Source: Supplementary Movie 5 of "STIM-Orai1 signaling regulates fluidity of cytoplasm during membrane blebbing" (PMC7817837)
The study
The authors film blebs, rounded protrusions of the plasma membrane that grow and then retract, in the human colorectal carcinoma cell line DLD1. They ask how the state of the cytoplasm, calcium and the cell cortex are controlled during the bleb cycle.

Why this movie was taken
It looks at the endoplasmic reticulum (ER) and the plasma membrane together in live blebbing cells. The DLD1 cells express GFP-PLCδ-PH (green, marks the plasma membrane) and Sec61β-mCherry (red, marks the ER); no drug treatment is stated. Live confocal fluorescence imaging, a single panel showing part of a cell edge. Frames are 5 s apart; the printed clock (min:s) runs from 00:00 to 01:25. Scale bar 2 µm. According to the legend, arrowheads mark what the authors consider to be contact sites between the ER and the plasma membrane.

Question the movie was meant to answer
Where is the ER relative to the plasma membrane of a bleb, and does this change over the bleb cycle?

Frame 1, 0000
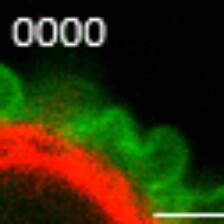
The edge of this DLD1 carcinoma cell is blebbing. In blebbing cells generally, the plasma membrane detaches from, or tears, the actin cortex beneath it, and cytosol driven by actomyosin-generated pressure inflates it within seconds. A new cortex then assembles under the naked membrane, and myosin II pulls the bleb back over a minute or so. PLCδ-PH marks the membrane by binding PI(4,5)P2, and Sec61β marks ER membrane. The ER stores calcium, and where it comes within tens of nanometres of the plasma membrane it can support store-operated calcium entry and lipid exchange. The movie asks whether ER enters blebs and approaches their membrane, and at which stage.

Now the ER is packed in a dense band around a Sec61β-poor interior, probably the nucleus, while several blebs bulge beyond it. The rounded bleb farthest along the edge, just over 1 µm wide, has a clear PH rim but little Sec61β inside, so its lumen is largely free of ER. The signals overlap mainly near bleb bases, too coarsely to prove contact. A hazy protrusion between two sharper blebs carries faint Sec61β, perhaps ER in an out-of-focus bleb. One frame cannot tell which blebs are growing or retracting.

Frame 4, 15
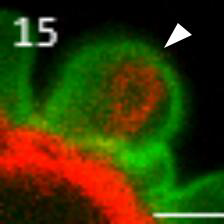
A large bleb has inflated, and ER has moved into its lumen after most of the membrane expanded. The hazy protrusion probably became this bleb: its PH-marked membrane ballooned mainly between 5 and 10 s and then changed little, reaching nearly 4 µm across. That burst fits pressure driving cytosol under detached membrane, though some of the bleb may have swung into focus. The bleb on the opposite side inflated over the same 10 s, its top advancing about 1.5 µm, so pressure found more than one weak site at once.

At 10 s the ER was only a faint patch in the lower part of the lumen. By 15 s it is a brighter loop reaching toward the far membrane, while much of the rest of the lumen stays ER-poor. Inflowing cytosol probably carried it in, but microtubule-based ER extension or focal shift could contribute. The loop dims to about half where it nears the cell-body ER, so a link is likely but not clearly resolved.

A dark gap still separates most of the loop from the PH rim. Near the arrowhead, faint Sec61β signal now meets the rim, which it did not at 10 s. That suggests local approach but cannot establish a nanometre-scale contact, least of all while the rim is hazy and its membrane may slope through the section.

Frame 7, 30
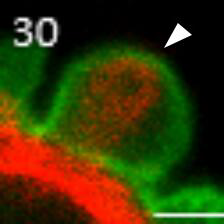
The big bleb's burst is over, and ER keeps spreading through its lumen while the membrane only fills out slowly. The dome no longer advances, but the side near the small neighbouring bleb rounds out and the neck there shifts along the cell by about 1 µm, so the outline gains roughly a quarter in area, partly by taking over the small bleb's place. Rapid expansion and ER filling are therefore separate phases, with ER lagging. In other blebbing cells a new cortex assembles once inflation slows; actin is unlabelled here.

At 20 s a bright Sec61β strand joined the loop to the bleb base, strong evidence that this ER is continuous with the cell-body network. By 30 s the loop has broadened into a diffuse mesh against the dome. Sec61β now overlaps the PH rim along a broad arc of the dome, not just at the arrowhead, while the side near the small neighbour stays ER-poor. ER extension or residual flow probably drives this, though ER moving into focus could contribute. True contact remains unresolved.

The small bleb and the bright PH fold at the neck flatten away, probably by retraction or merging. The bleb on the opposite side, which inflated together with this one, has already sunk about 0.7 µm since 20 s.

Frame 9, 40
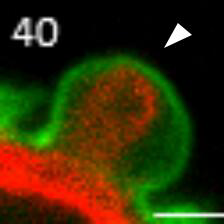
The large bleb has reached its plateau, and its ER now looks broadly continuous with the cell-body network. The dome and neck shift together with the cell edge, so the bleb keeps its height and is not yet clearly retracting. The PH-marked line across its base fades by 40 s, leaving a wide passage where Sec61β signal runs from the perinuclear band into the lumen. The line may have been folded membrane that is now gone: related work found PH-labelled membrane invaginations at the base of expanding blebs that disappear during retraction [PMC13213987]. Since the PH rim also sharpens, the optical section may instead simply cut through an already open neck.

Within the lumen, a brighter ER strand appears at 35 s along the shoulder and persists. ER overlap with the PH rim shrinks from a broad arc of the dome at 30 s to a short stretch near the apex by 40 s, although the arrowhead still marks the same spot. The sharper rim may account for part of that loss. The side toward the small neighbour stays ER-poor, perhaps because crowding or missing microtubule tracks limits spread.

The bleb on the opposite side drops by over 1 µm, much more than the cell edge moves, so it is retracting earlier than the large bleb: neighbouring blebs need not keep step.

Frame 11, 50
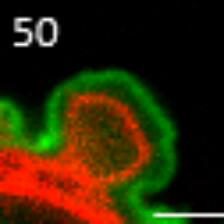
The large bleb has begun to retract, and its ER has let go of the membrane and gathered into a shell set back from it. By 45 s Sec61β no longer reaches the PH rim anywhere on the dome, and the arrowhead is gone. Between 40 and 50 s the apex and the side near the small neighbour draw in by about 0.4 µm while the neck barely moves. The PH rim flattens, then becomes angular and slightly puckered. A pressurised membrane would stay round, so a new cortex is probably pulling on it through myosin II, though neither is labelled.

The ER retreats from the apex faster than the membrane does, opening a gap of roughly half a micrometre where the two nearly touched. Meanwhile a Sec61β arc forms along the formerly ER-poor side, which weakens my idea of a lasting barrier there. The fairly even gap could reflect a thickening actin layer that excludes or pushes back ER, but cortex-driven flow or a shifted focal plane could also contribute. Both ends of the arc merge with denser ER at the base, supporting continuity with the cell-body network.

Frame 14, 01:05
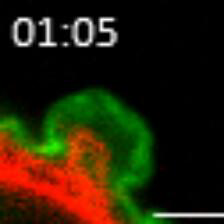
The large bleb keeps retracting, and its ER withdraws about twice as fast as its membrane. The apex drops by roughly 0.5 µm, partly with the whole cell edge, while the ER front falls about 1 µm at a steady pace. After 55 s the ER also leaves the side toward the small neighbour, so the shell collapses into a short tongue still joined to the cell-body network.

This leaves a Sec61β-poor zone about 1 µm deep under the apex and that flank, while ER stays near the opposite neck. A thin cortex alone does not fill such a zone: in the study's companion movie of actin and the ER protein E-Syt1, ER also falls back by about 1 µm behind an actin rim mostly around half a micrometre thick. A finer actin meshwork reassembles inside retracting DLD1 blebs [PMC13083957], so actin could still be displacing ER from deeper in. Returning cytosol or tension within the ER network may also draw it back, and a focal shift could exaggerate the lead.

The PH rim becomes broader and hazier, probably because surplus membrane folds or slopes through the section. The bleb on the opposite side sinks further, with ER now just beneath its rim.

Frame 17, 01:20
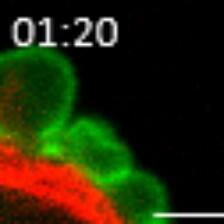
The retracting bleb has lost its ER before it finishes shrinking, while new blebs burst out on both flanks. The Sec61β tongue drops about 0.6 µm by 01:10 and merges with the cell-body band by 01:15. The membrane apex falls about 0.7 µm over the full interval, leaving a PH-lined pocket nearly free of ER. By 01:20 the pocket's open centre is only about half a micrometre deep, because broad, bright PH signal crowds in from the rim and now also lines the base. Continued shrinkage with a puckered, brightening rim fits myosin II folding surplus membrane.

On the opposite side, where the earlier bleb sank, a hazy protrusion at 01:10 becomes a smooth, taut dome by 01:15, then slows; some of it may have entered focus. Its lumen starts ER-poor, and a faint Sec61β plume reaches far inside only by 01:20, repeating the ER lag of the first bleb. The smaller new bleb, out within 5 s, is still ER-poor. Pressure probably breaks out where the cortex is locally weak, perhaps helped by fluid squeezed from the retracting bleb.

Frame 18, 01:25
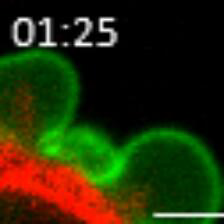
The newest bleb inflates explosively while the old one keeps contracting beside it. In 5 s its membrane advances by more than 1 µm and rounds into a smooth dome nearly 3 µm wide, as expected if pressure drives cytosol under membrane freed from its cortex; some of the change may be membrane entering focus. ER again lags: faint Sec61β reaches only just beyond the base, leaving most of the lumen ER-poor and the PH rim far from any ER.

The opposite bleb hardly expands, so it is probably near plateau. Its Sec61β plume shifts toward mid-lumen and looks joined to the cell-body ER, but still stops short of the dome. The old bleb narrows and sinks by about 0.2 µm, with a bright PH rim and little ER. That loss looks small beside its neighbour's growth, so my idea of fluid squeezed across is at best a partial explanation; general cell pressure is likelier.

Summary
Blebbing in this DLD1 cell runs as repeated cycles, not held in step between neighbours, in which ER enters after the membrane expands and leaves before it has fully retracted. In the main bleb, PH-marked membrane ballooned mainly between 5 and 10 s, as expected when cytosol is driven under membrane freed from the cortex; the bleb on one side inflated with it but began to sink after about 20 s. ER was only a faint patch at 10 s and a loop at 15 s. While the outline filled out slowly on one flank until about 35 s, ER spread through the lumen, joined the cell-body network and overlapped the rim, most widely at 25–30 s. That overlap was gone by 45 s, as retraction began and the rim started to pucker, probably because a new cortex and myosin II pulled on it; neither is labelled. ER drew into a shell by 50 s and a tongue by 01:05, and rejoined the cell-body band by 01:15 while the membrane was still shrinking. From 01:10 new blebs inflated on both flanks, initially ER-poor. Some appearances and losses may reflect focal shifts.

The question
The movie answers this partly. ER position clearly changes over the cycle in the main bleb: largely absent during the burst (10 s), meeting the rim locally at 15 s, along a broad arc of the dome at 25–30 s and only near the apex by 40 s, then about half a micrometre back in early retraction (50 s) and mostly confined to the base later (01:05–01:25). The authors' arrowheads span 15–40 s, so they begin after the burst and end as retraction starts. The overlap is compatible with contact sites, but confocal resolution cannot show gaps of tens of nanometres, and the rim is hazier before 40 s, when sloping membrane could exaggerate it. The new blebs at 01:15–01:25 repeat only the early ER-poor stage and ER lag. Only one full cycle was followed, in one optical section, and no function of the contacts was measured. Sizes assume the printed scale bar, which runs to the image edge, is complete.

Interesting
1. ER withdraws ahead of the membrane (45 s–01:15). It may be pulled back by tension in its network, carried by returning cytosol, or displaced by actin. The companion actin and E-Syt1 movie shows the same lead, with ER further back than the actin rim is thick; a finer meshwork inside retracting blebs [PMC13083957] could fill the difference. I am fairly sure of the lead, unsure of the cause. Volumetric imaging with labelled actin, microtubules and cytosolic tracer particles, plus nocodazole or local myosin inhibition, would separate these.

2. At 50 s ER forms a shell around an ER-poor core, where a looser loop and mesh lay earlier. It could be a sheet or network lining the cortex, or a compressed network. The shape is clear in this section, its three-dimensional form is not. Fast volumetric super-resolution imaging, or correlative electron microscopy, would show it.

3. A bright PH focus builds at one neck from 25–30 s and persists to 01:25, while blebs on either side retract and grow. It could be folded membrane, local PI(4,5)P2 enrichment, or a cortex-anchored boundary. I am fairly sure it persists. A lipid-independent membrane marker alongside PH, with labelled ezrin, would distinguish these.

